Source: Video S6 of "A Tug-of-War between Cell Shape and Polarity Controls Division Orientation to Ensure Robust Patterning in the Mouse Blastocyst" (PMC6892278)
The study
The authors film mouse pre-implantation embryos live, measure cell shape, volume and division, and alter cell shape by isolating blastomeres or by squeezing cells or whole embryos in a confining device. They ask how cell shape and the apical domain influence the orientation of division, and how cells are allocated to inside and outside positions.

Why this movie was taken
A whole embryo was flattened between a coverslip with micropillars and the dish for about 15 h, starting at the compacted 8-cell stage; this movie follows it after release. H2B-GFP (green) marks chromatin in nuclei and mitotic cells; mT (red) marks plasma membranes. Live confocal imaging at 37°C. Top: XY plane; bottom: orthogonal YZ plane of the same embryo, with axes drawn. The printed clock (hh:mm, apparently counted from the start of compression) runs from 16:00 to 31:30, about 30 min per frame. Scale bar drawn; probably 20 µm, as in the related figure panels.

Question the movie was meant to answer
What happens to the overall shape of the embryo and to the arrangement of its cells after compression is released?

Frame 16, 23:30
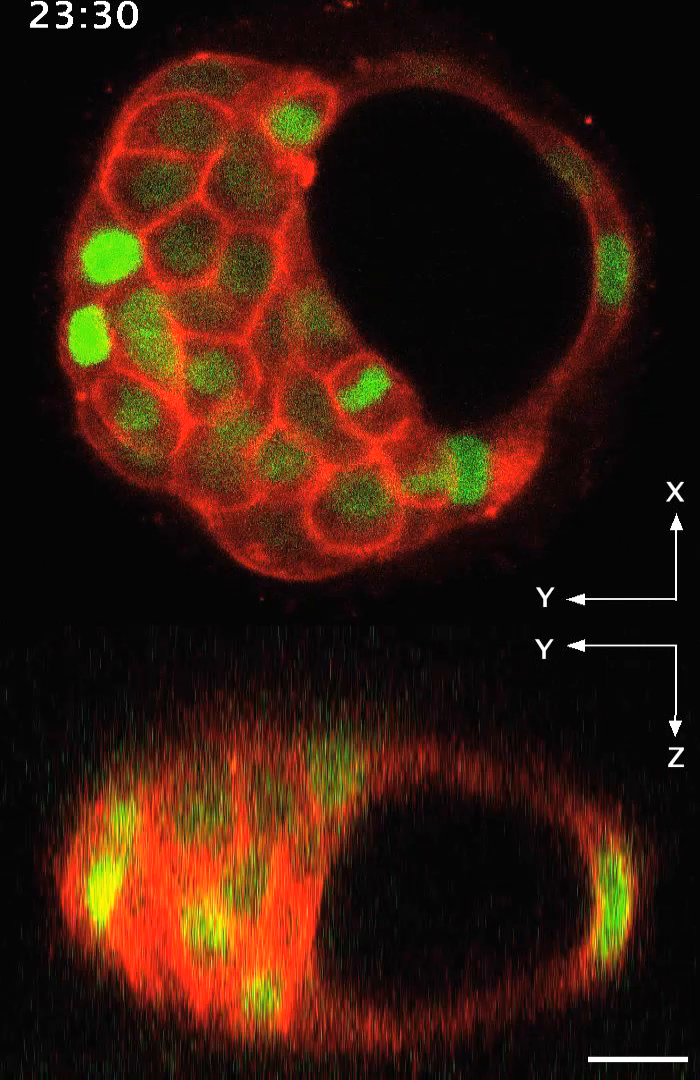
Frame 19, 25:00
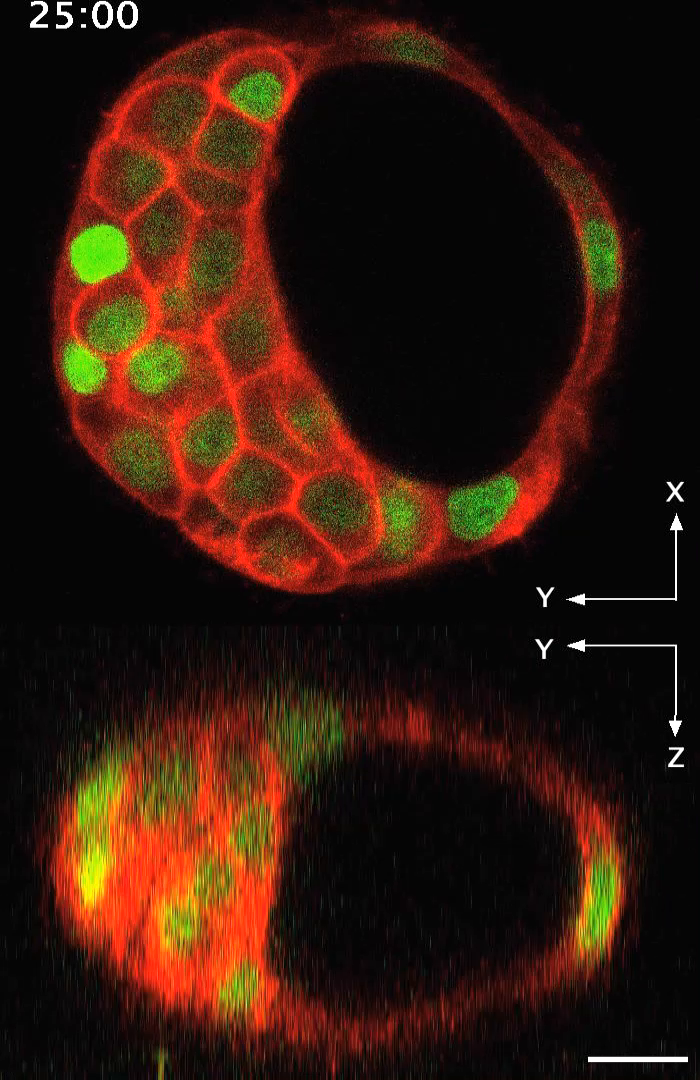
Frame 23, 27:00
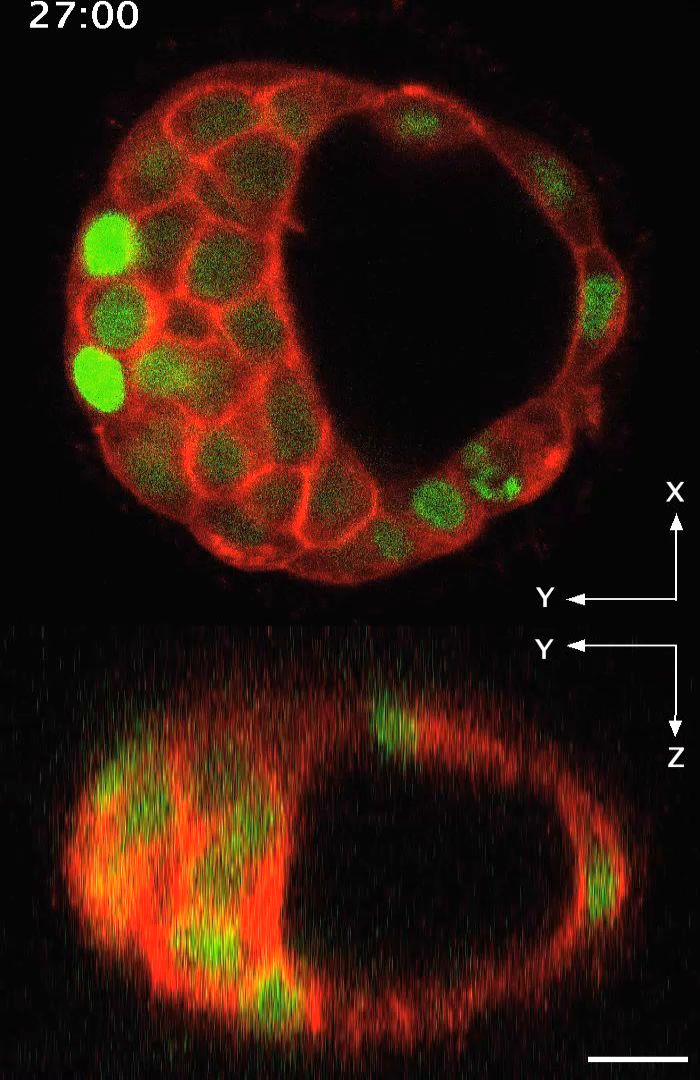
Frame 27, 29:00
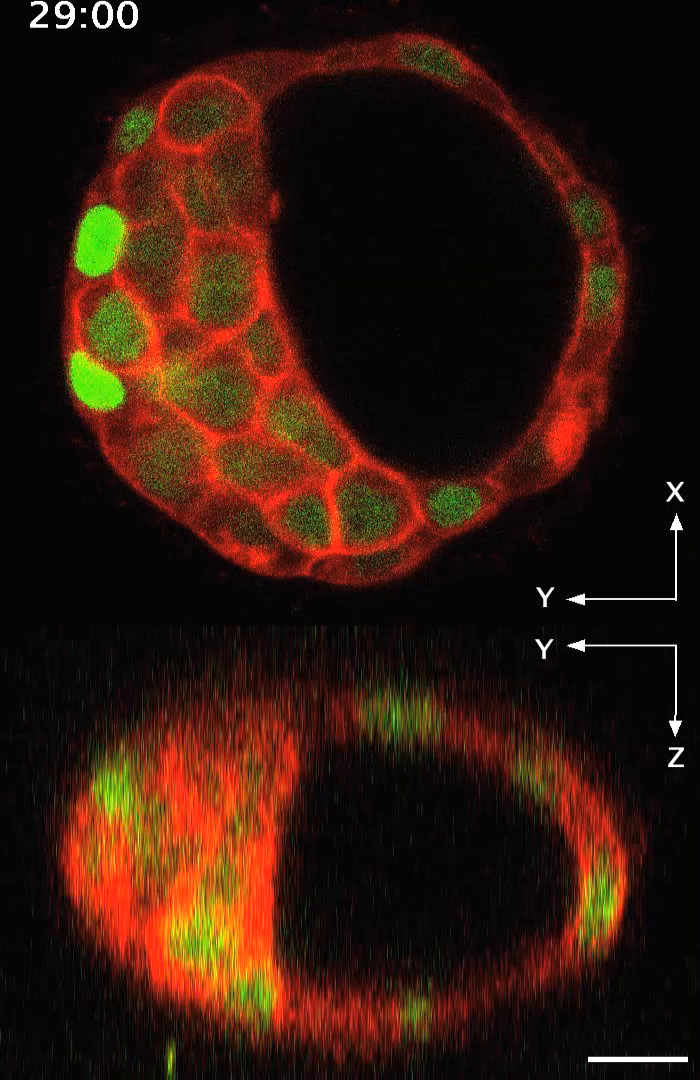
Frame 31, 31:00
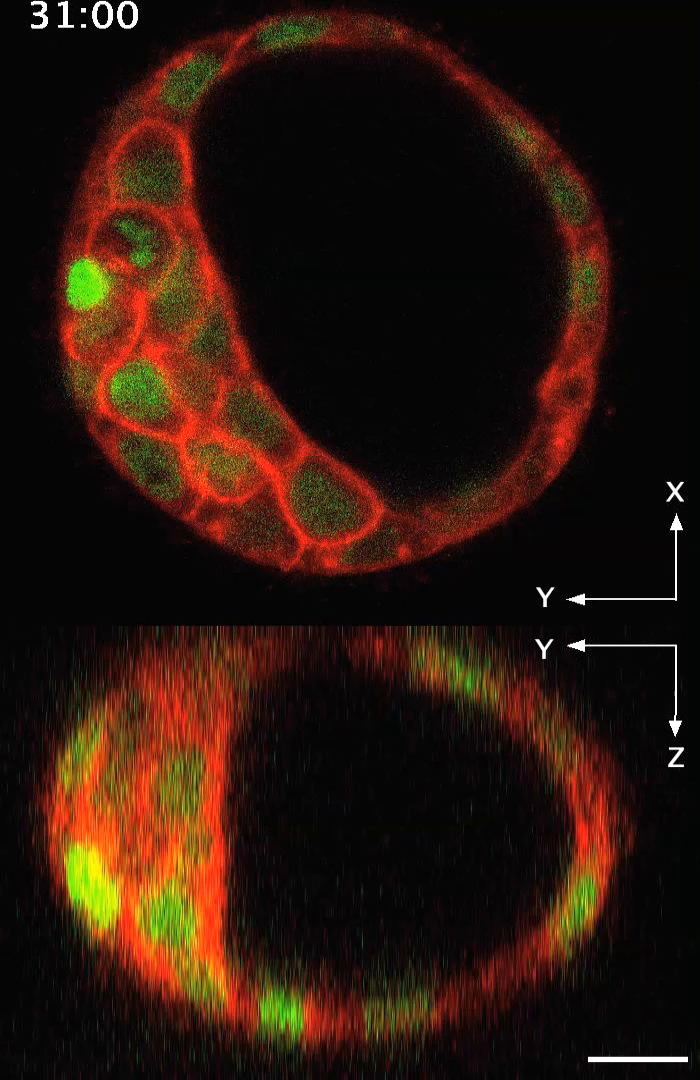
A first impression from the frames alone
Several wall cells are mitotic or show condensed chromatin within about an hour before the blastocoel partly collapses, and the cavity then refills. Seen: compact mitotic H2B-GFP where cell mass meets wall at 25:30; a bulging mural cell with clumped chromatin at 26:00, followed at 26:30 by two nuclei along the same wall stretch; a condensed, very bright roof nucleus in YZ at 26:30. The cavity then loses about half its XY area by 27:30 and has regained much of it by 29:00. Known: in other mouse blastocysts, trophectoderm mitosis can loosen junctions and precede collapse. Inference: several mitoses close together in one thin wall may trigger the leak more readily than one. Timing alone can't show cause, and tension-driven rupture or light damage could do the same.

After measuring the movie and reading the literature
Wall cells divide around a blastocyst cavity collapse
In one mouse embryo recovering from being squashed, four cells in or beside the thin wall of the fluid cavity divide within about 90 minutes, and during this burst the cavity suddenly loses around half its cross-section and then refills; the movie cannot show that the divisions cause the collapse.

First, what could not be tested: whether wall division causes the collapse. That needs many embryos, a leak tracer and blocked mitosis; here there is one collapse in one embryo.

The blastocyst wall is a one-cell-thick epithelium holding fluid under pressure. In Video S6 the cavity of an embryo released from compression grows steadily until 26:30, then loses 48% of its XY area by 27:30 and 46% in the independent YZ plane, roughly 60% of volume on an ellipsoid estimate. The outline shrinks and the wall buckles. It refills to 79% at 29:00, 99% at 30:30 and then passes its old maximum. This is real, not drift.

The mitoses are real too, four in two planes. A cell where mass meets wall has condensed chromatin at 25:30; a mural cell bulges with clumped chromatin at 26:00; a compact bright nucleus sits in the roof at 26:30. The reader missed a fourth: a lower-wall nucleus, patchy at 26:30, is a broken prometaphase-like ring at 27:00, mid-collapse. One detail is wrong: of the two nuclei along the wall at 26:30, the upper was there beforehand.

Several measurements go against a causal reading. The cavity grew another 14% through the first two figures, and cells at its edge divided around 22:00 and 23:00 without collapse. The base rate is high: Figure 6D suggests some 4-5 divisions per hour per embryo (read by eye), so most hours would include a wall mitosis by chance. The roof and lower-wall cells are better timed, but with 30 min between frames neither order nor leak site can be fixed. My automatic scan misses two of the figures, so absence of mitosis at other times is by eye. Rupture at maximum stretch, pump failure and light damage remain open. I put a contribution of mitosis at about 50%, mainly from prior knowledge.

The source neither mentions nor plots the collapse in what I read. It describes progressive recovery; Figure 6B shows 16:00, 24:00 and 32:00, skipping the event, and Figure S4 stops at 20:00.

The biology is not new. Collapse is documented in mouse and human blastocysts. Trophectoderm mitosis as its trigger is, from memory, a result of Chan et al. 2019, which I could not open. That several mitoses together leak more than one is untested. None of three other movies reaches this stage with a usable readout.

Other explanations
1. Tension- or pressure-driven rupture at maximum stretch, mitoses incidental (about 30%). For: collapse starts at the largest cavity so far. Against: the cavity later reaches 119,905 px, 6% larger in XY, without collapse by the end; weak, as the wall may have strengthened.
2. Light or handling damage, or transient ion-pump failure (about 12%). For: long two-colour imaging; a Na+ rise in trophectoderm was reported before a collapse in one embryo (PMC12043133). Against: refilling starts within 30-60 min and no wall cell visibly dies. No unexposed control.
3. Active wall contraction driving fluid out (about 6%). For: rounded, thickened wall cells at 27:00-27:30, though rounding is expected once tension is lost. No myosin marker.
4. Reverse order, collapse relaxing cells that then round: cannot explain (a)-(c), which precede it; could add to the rounded look of (d), whose chromatin was already patchy at 26:30.
5. Drift or plane change: rejected (below 2%), as XY and YZ agree.
6. Condensed nuclei apoptotic, not mitotic: unlikely, since an ordinary nucleus stands at each place by the next frame or two; daughters were not tracked in 3D.

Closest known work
Nearest opened: PMC12043133, mouse blastocyst area collapses over time, one preceded by a trophectoderm Na+ rise. Same: the collapse. Different: no mitosis data; not previously flattened. It cites Niimura 2003 on contractions in mouse blastocysts.
Nearest in idea, NOT opened: Chan et al. 2019, Nature 571:112, not found in the open collection, seen only as a citation in PMC10903447 and the source. From memory, an untested lead: mouse blastocysts cycle through collapse and refilling, and trophectoderm mitosis under pressure weakens junctions and triggers collapse. Different: here the embryo was flattened and several wall mitoses cluster.
PMC10546075 (opened): human spontaneous collapse, enough cases for meta-analysis, mechanism called unclear; cites Togashi 2015 for junction or pump failure. PMC10158982 (opened): mature tight junction seals prevent collapse; no mitosis link found with my terms. PMC6912163 (opened): no match for collapse, leak or mitosis. PMC8460836 (opened): MDCK lumens, background. PMC13641924 (opened): nothing on collapse in the passages returned.
Left as new: only that one previously flattened embryo shows a collapse amid 4 wall mitoses.

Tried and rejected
Focus or drift artefact: rejected by concordant XY and YZ loss. A fixed-threshold cavity measure failed in YZ for many frames and was replaced by the largest enclosed dark region, which gives no YZ value from 30:00 on because the embryo leaves the field. Automatic wall-band scan for condensed nuclei misses (b) and (d), so not used to claim absence. Nucleus crop failed on the 22:00 anaphase. 'Two daughter nuclei' at 26:30 rejected as stated. Repeat in other movies: none informative. No p-value for clustering: one event, synchronised divisions, two planes.

